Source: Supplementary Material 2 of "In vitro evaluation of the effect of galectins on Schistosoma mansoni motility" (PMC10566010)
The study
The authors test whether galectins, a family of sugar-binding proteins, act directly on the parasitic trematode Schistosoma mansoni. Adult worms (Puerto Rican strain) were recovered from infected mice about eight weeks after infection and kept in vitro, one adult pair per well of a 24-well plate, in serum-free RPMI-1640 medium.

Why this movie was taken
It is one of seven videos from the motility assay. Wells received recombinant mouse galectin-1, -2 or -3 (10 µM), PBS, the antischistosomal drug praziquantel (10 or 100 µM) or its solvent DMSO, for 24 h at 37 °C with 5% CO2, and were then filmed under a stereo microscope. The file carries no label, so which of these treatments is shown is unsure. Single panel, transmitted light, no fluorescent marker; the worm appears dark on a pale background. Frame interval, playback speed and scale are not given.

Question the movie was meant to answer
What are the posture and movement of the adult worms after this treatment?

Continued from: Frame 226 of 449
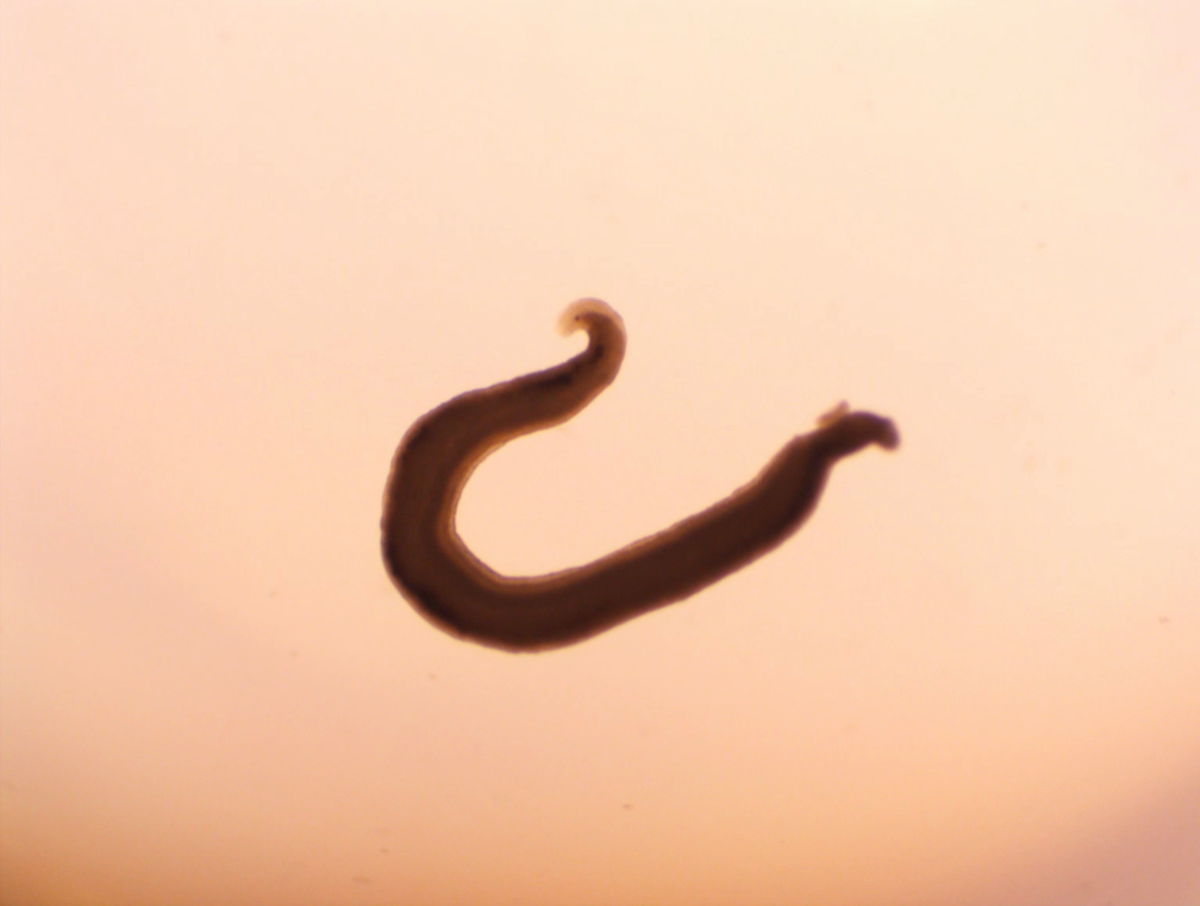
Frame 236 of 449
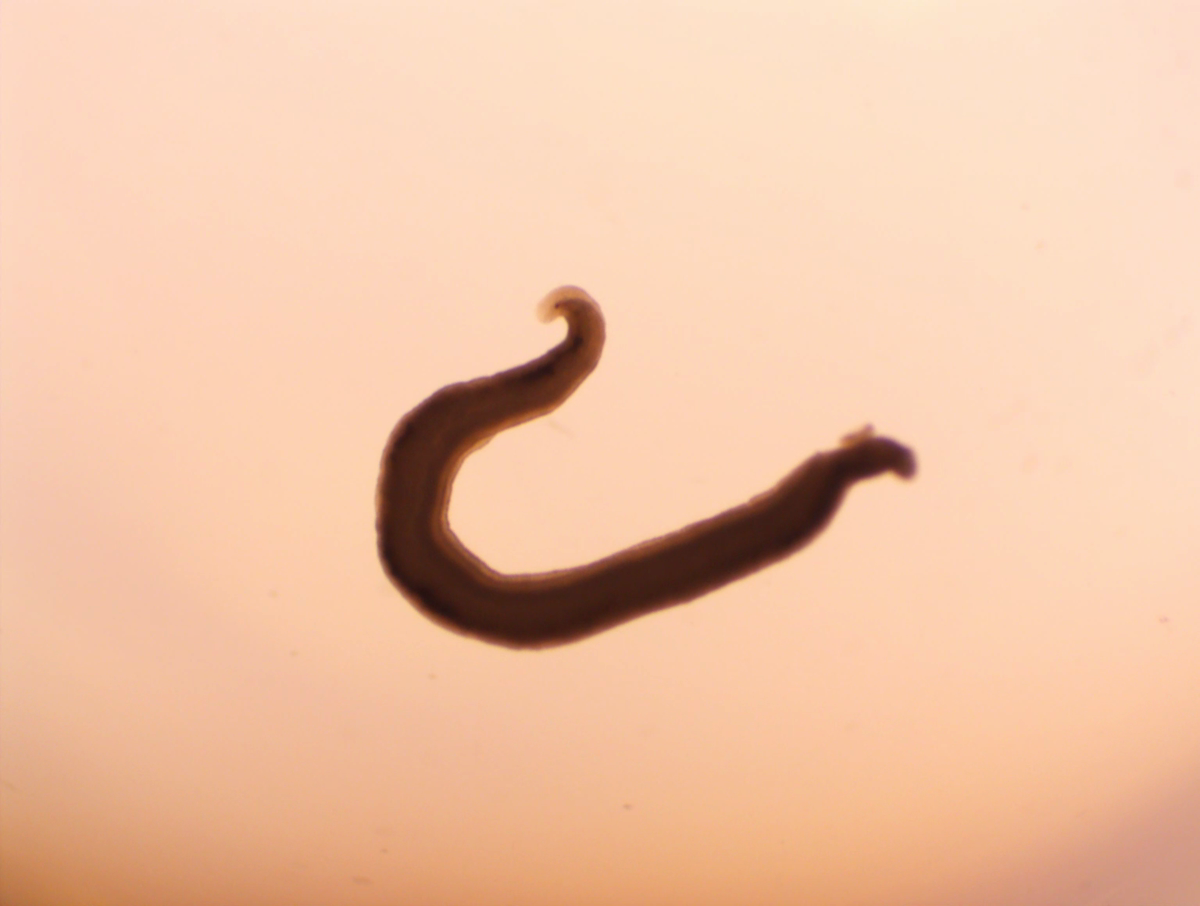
The worm keeps opening its C at a nearly constant, slow pace, so the release of ventral tone on both sides of the bend continues without running down or reversing. The front trunk straightens and swings the forebody, with its probable ventral sucker, away from the tail; the tail section swings the opposite way with its hook still curled.

The bend itself is unfolding unevenly. Its inner edge turns from a smooth arc into two blunt corners with a straighter stretch between them, and the corner nearer the front trunk stays almost in place. Ventral fibres are probably easing between two stretches that stay more contracted, although folding of the canal's edge could look similar.

The front trunk spans slightly more distance, mostly because it is straighter, and it does not visibly thicken. That again argues against whole-body spastic contraction, but such steady opening fits either active dorsal shortening or slow elastic recoil.

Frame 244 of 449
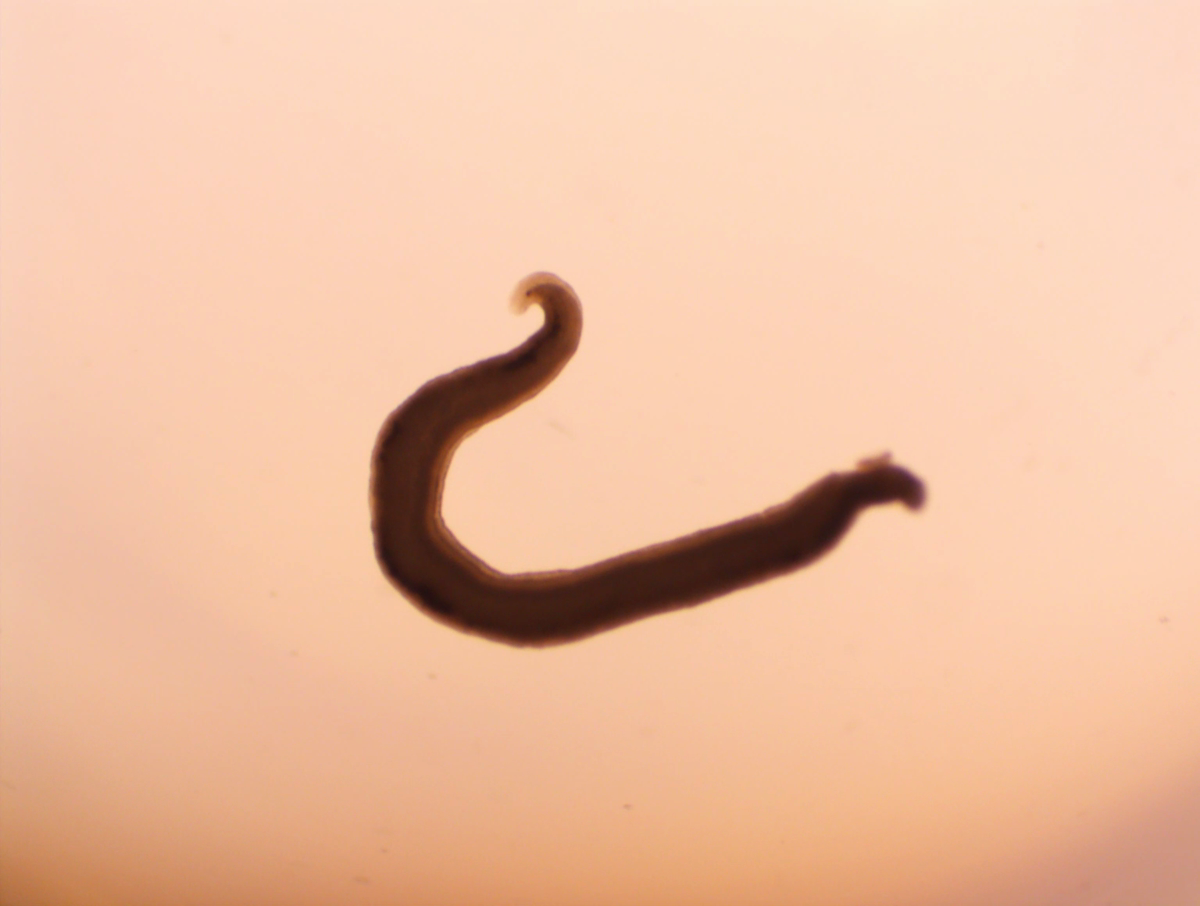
The worm keeps opening its C from both ends at the same slow, steady pace, with no sign of reaching a limit or reversing. The front trunk swings outward almost as one piece, carrying the forebody and probable ventral sucker passively, so most of the unbending must lie behind it.

The rear bend is releasing from its tail side. The inner corner nearer the tail shifts and the straighter stretch between the two corners lengthens slightly, while the corner nearer the front trunk stays put. Ventral fibres are probably easing toward the tail while tone or a fold of the canal's edge holds that front corner. Ahead of the still-curled hook, the dorsal hollow deepens a little, which favours local dorsal shortening over pure recoil, though a twist could look alike.

Both ends move without visible gripping or whole-trunk shortening; the treatment stays unresolved.

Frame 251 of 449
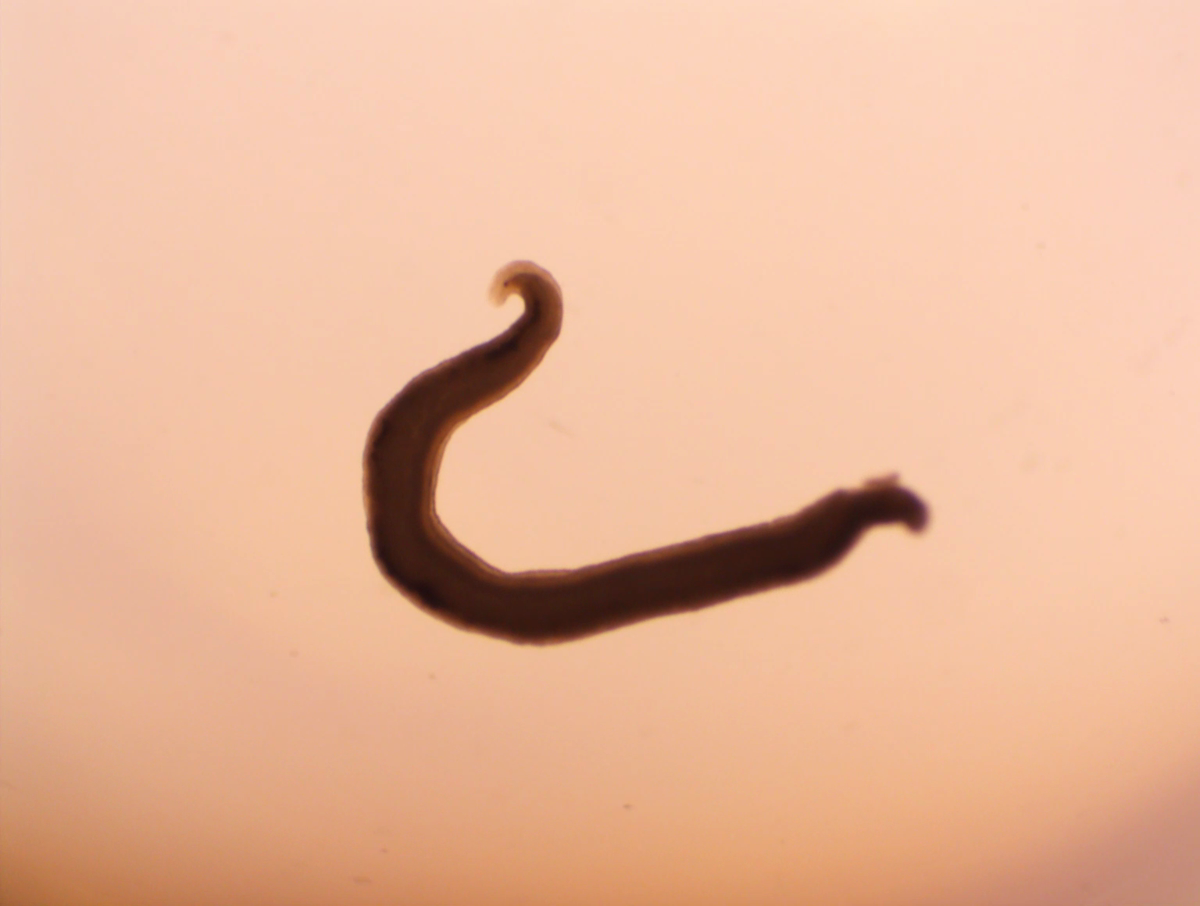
The worm goes on opening its C slowly and without pause, so ventral tone is still easing or dorsal fibres are still shortening, and the movement has not reached a limit. The front trunk swings outward by a few degrees as a nearly straight piece, carrying the forebody and probable ventral sucker with it. The tail section swings the opposite way by a similar amount, and the back of the rear bend shifts outward with it.

The inner corner nearer the front trunk keeps its place, but its angle appears to widen. That corner therefore looks more like a hinge that yields than a stretch held firmly by tone, as I suggested earlier. Matched swings of both ends around it fit unbending in this short region, with the rest carried along.

The hook and the dorsal hollow ahead of it hardly change, so regional tone there probably persists. Such steady unloading still cannot separate active shortening from recoil, or identify the treatment.

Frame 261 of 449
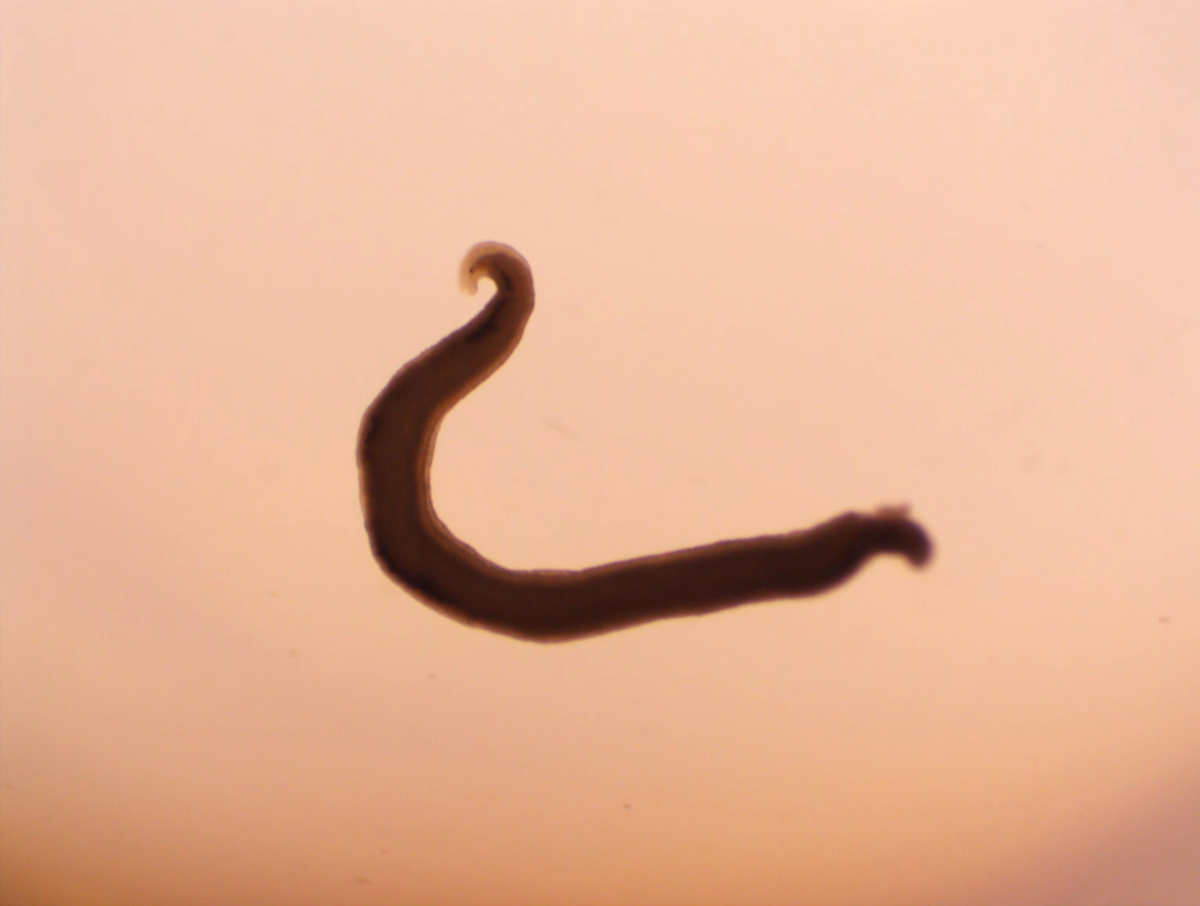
The worm is still opening its C at the same slow, steady pace, so the change in muscle balance behind this phase has neither reached its limit nor reversed. The tail section and the forebody with its probable ventral sucker move clearly farther apart. The front trunk turns outward by several degrees, staying nearly straight and without obvious thickening.

The movement is no longer flat on the dish. The forebody has been losing focus as the C opens while the trunk behind it stays sharp, so it is tilting out of the focal plane, probably lifting. It looks shorter and more strongly arched dorsally; dorsal shortening at the neck and foreshortening could both contribute.

The corner nearer the front trunk softens into a broader curve, which suggests the unbending is spread through neighbouring body wall. That weakens my earlier picture of one short hinge: ventral longitudinal tone is probably easing over a longer stretch, or dorsal fibres are shortening there.

The tail section also straightens away from the rear bend, while its hook stays curled and perhaps tightens slightly, so local tone there probably persists, although a small twist could mimic it. The treatment is still unresolved.

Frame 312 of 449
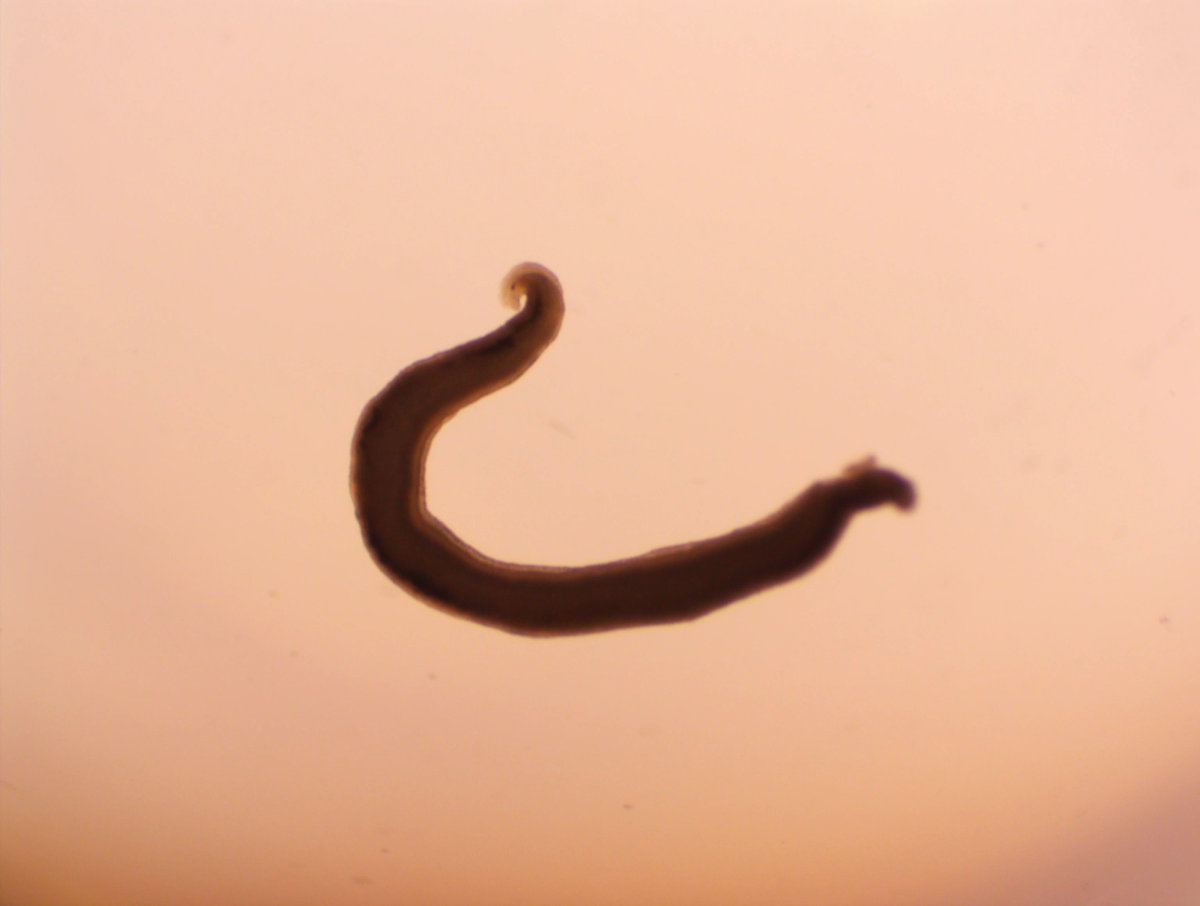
The worm ends its long opening, hesitates, and closes its C again, so muscle tone has now reversed a third time, making an open-close-open-close sequence. The front trunk first swings a little farther outward and nearly stops. It then curves ventrally, carrying the forebody and probable ventral sucker toward the tail with increasing speed, while the tail section folds inward at about the same time. The forebody is most blurred at the widest opening and becomes somewhat sharper as the C closes, so the front probably tilts away from the dish and back as well as sideways.

Ventral longitudinal fibres are probably shortening along both the front trunk and the rear bend. That differs from the first closing, which began mainly in the rear bend while the front trunk stayed straight, so the worm can vary which regions it recruits. On the inner edge, the corner nearer the front trunk has smoothed away, while the one nearer the tail becomes the sharpest point of the bend. Ventral shortening is therefore probably concentrated there, unless a fold of the canal's edge has formed.

The hook tightens as the tail folds, suggesting local dorsal tone, although a twist could contribute. Repeated reversal makes passive recoil alone untenable and argues against fixed spastic paralysis, but does not identify the treatment.

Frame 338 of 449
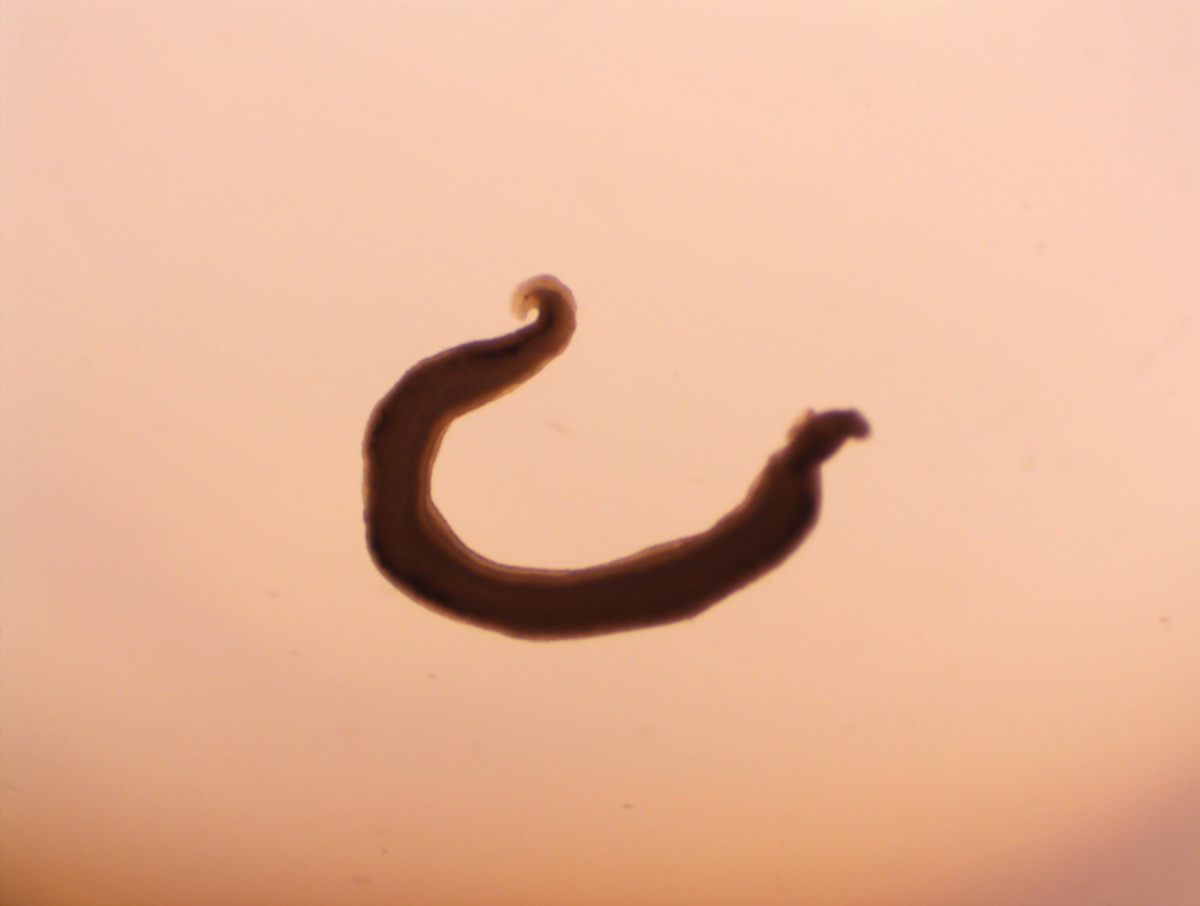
The worm carries on closing its C, but the work passes from tail to front, so different stretches of body wall shorten at different times. The tail section folds inward early and then almost stops, while the forebody, with its probable ventral sucker, slows and then swings toward it clearly faster late on.

The new curvature lies mainly in the anterior part of the front trunk, which bends ventrally as its dorsal edge rounds into a shoulder behind the forebody; the trunk nearer the rear bend stays almost still. Ventral longitudinal fibres just behind the forebody are therefore probably shortening. Late on, the forebody turns ventrally further than the trunk, so its dorsal bend at the neck eases, though it is also returning toward focus and a change of tilt could exaggerate this. The same order, tail before front, appeared in the previous closing, which hints at a repeated recruitment pattern, though two cases cannot show conduction along nerves.

The hook loosens slightly, so its earlier tightening was not sustained, unless a twist misleads. Neither sucker visibly grips, and this slow bending without travel still does not identify the treatment.

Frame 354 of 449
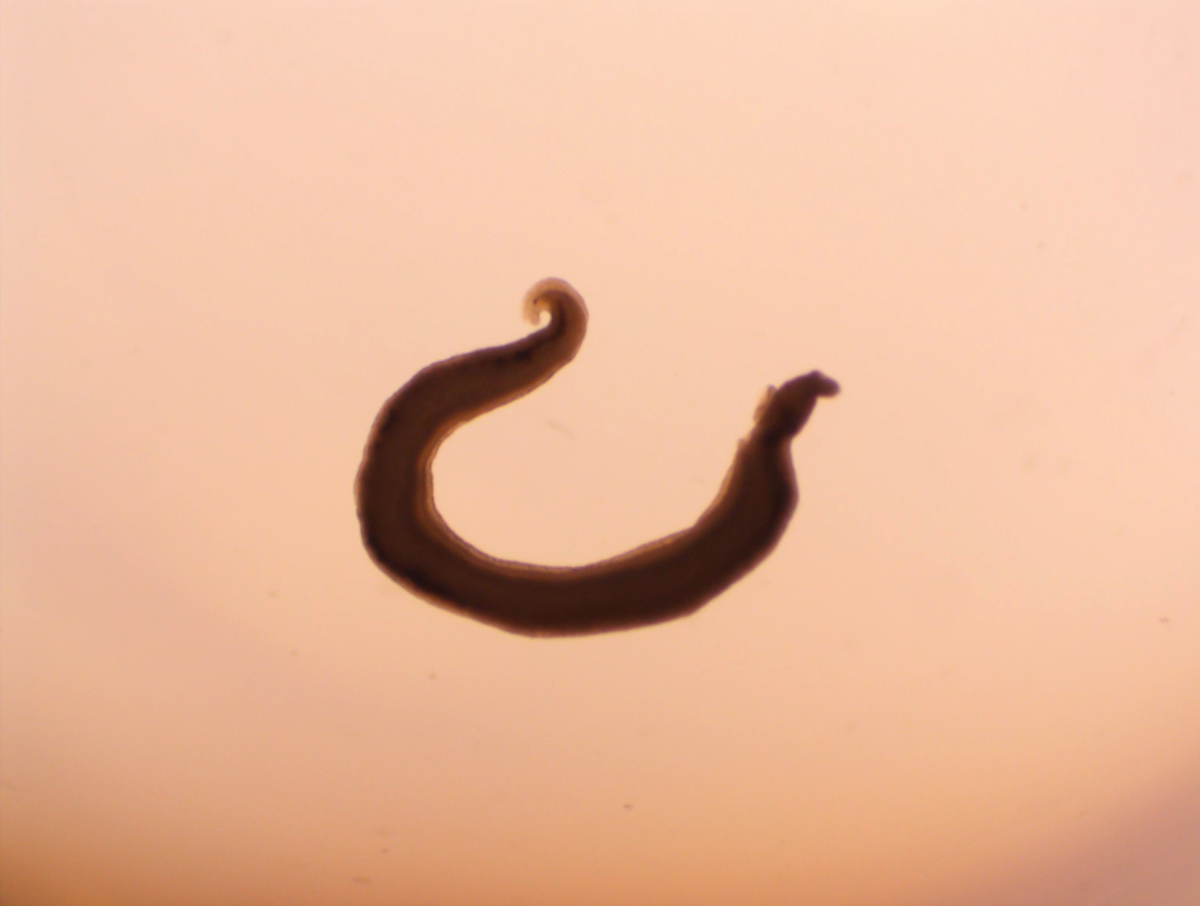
The worm keeps closing its C, with the front trunk still doing most of the work. Ventral longitudinal fibres behind the forebody are probably still shortening: the anterior trunk turns more steeply toward the tail around a bend partway along the front trunk, and carries the forebody inward without stopping. The trunk behind that bend hardly moves.

The forebody's outline also becomes clearly sharper over this interval, so it is levelling back into the focal plane of the trunk, probably settling toward the dish. It looks longer and more in line with the anterior trunk. Part of that is probably the change of tilt; easing dorsal tone at the neck could add to it, but the outline cannot separate the two. Either way, the front end moves in three dimensions as the C closes.

The tail drifts slightly toward the forebody, with its hook still curled, while the rear bend becomes a little rounder. Nothing here shows gripping or whole-body contraction, and the treatment remains unresolved.

